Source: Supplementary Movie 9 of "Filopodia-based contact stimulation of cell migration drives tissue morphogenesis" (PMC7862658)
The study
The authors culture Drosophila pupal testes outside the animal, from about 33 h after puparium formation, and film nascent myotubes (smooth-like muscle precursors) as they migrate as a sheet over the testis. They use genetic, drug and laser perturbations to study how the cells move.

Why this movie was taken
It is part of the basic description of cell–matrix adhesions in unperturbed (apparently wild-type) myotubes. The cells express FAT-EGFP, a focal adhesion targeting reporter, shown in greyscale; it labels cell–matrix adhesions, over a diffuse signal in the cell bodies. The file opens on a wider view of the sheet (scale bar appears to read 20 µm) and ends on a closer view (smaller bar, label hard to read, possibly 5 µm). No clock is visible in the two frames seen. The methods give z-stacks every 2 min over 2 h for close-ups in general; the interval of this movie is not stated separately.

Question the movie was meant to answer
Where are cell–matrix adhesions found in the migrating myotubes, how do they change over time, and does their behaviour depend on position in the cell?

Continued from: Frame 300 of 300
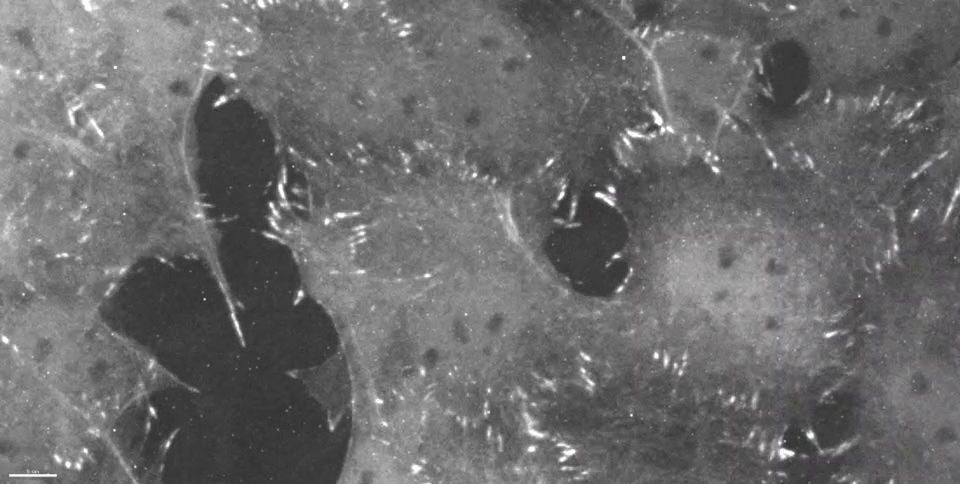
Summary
Myotubes move as a perforated sheet, gripping the matrix through FAT-EGFP-marked adhesions while making and breaking contact with neighbours. The film plays one sequence of about 60 images three times, at different scales, so its frames are not one continuous timeline. No clock is shown; at the 2 min interval of the paper's other FAT-EGFP movies the sequence would last about 2 h.

In the wide view (frames 1–97), the front advances unevenly to about frame 40, then mainly seals gaps. Apparent tears at 97–109 and 197–209 are rewinds.

In the front close-up (109–197), adhesive spikes precede membrane filling. The notch beside the flank cell widens by frame 125 as streaks fade, then is bridged near frame 144 and partitioned. The front contact thins to streak-rich strands by about frame 187 but still holds at 197.

In the rear close-up (209–300), one margin changes from spiky to smooth and back by frame 244. A forward seal reopens by frame 250; a bridge forms by frame 257 but fails by about frame 284, while the smaller gap shrinks. Closure thus probably combines anchored protrusion with tension along smooth edges, and contacts remain reversible.

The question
Largely answered for place, partly for lifetime. FAT-EGFP streaks occupy filopodial tips and spiky edges, facing both the front and internal gaps, and places where cells meet or overlap; cell centres carry fewer (frames 1, 105, 206, 300). They turn over: parallel streaks between front-row cells dwindle (109–125), while new ones appear along advancing spikes. Behaviour varies locally, since some smooth margins have few streaks and one anchor persists while the margins beside it round up (109–125).

The two mark classes suggest that the authors compared free edges with contacts. In the rear close-up, free-edge marks persist for a median of about five successive images and contact marks for about two (roughly 10 and 4 min at 2 min per image); the front close-up points the same way but has few contact marks. This suggests shorter-lived grips at contacts. However, the marks are a selected subset, vanishing while streaks remain, and these durations depend on how marks are linked between images, so the authors' own measurements are needed for exact values.

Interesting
1. The rear margin switches from spiky to smooth and back (212–244). Protrusion and edge contraction may be alternating states of one margin. The switch is clear; contractility is a guess. Test: image myosin and actin with FAT-EGFP, cut smooth arcs by laser and measure recoil, and inhibit ROCK.

2. Streaks persist where gaps have just sealed or contacts are thinning, yet some seals reopen (by 250 and 284). Adhesions may steady a young contact until cadherin junctions mature. Persistence is fairly certain in a few places; the role is speculative. Test: image N-cadherin with FAT-EGFP, relate streak loss to reopening, and reduce cadherin or integrin.

3. Withdrawing processes leave pieces in the gaps: a bright FAT-EGFP body beside the upright cell (by 125) and a small body with diffuse signal from the flank cell's side process (by 155). The bright body swings about 5 µm and changes shape (130–133), so it is probably loosely tethered or free rather than an adhesion fixed to the matrix. Separation of the second body looks clear; a faint tether on the first is possible. Test: membrane and integrin labels, and electron microscopy, to see what the pieces contain and whether later cells use or engulf them.

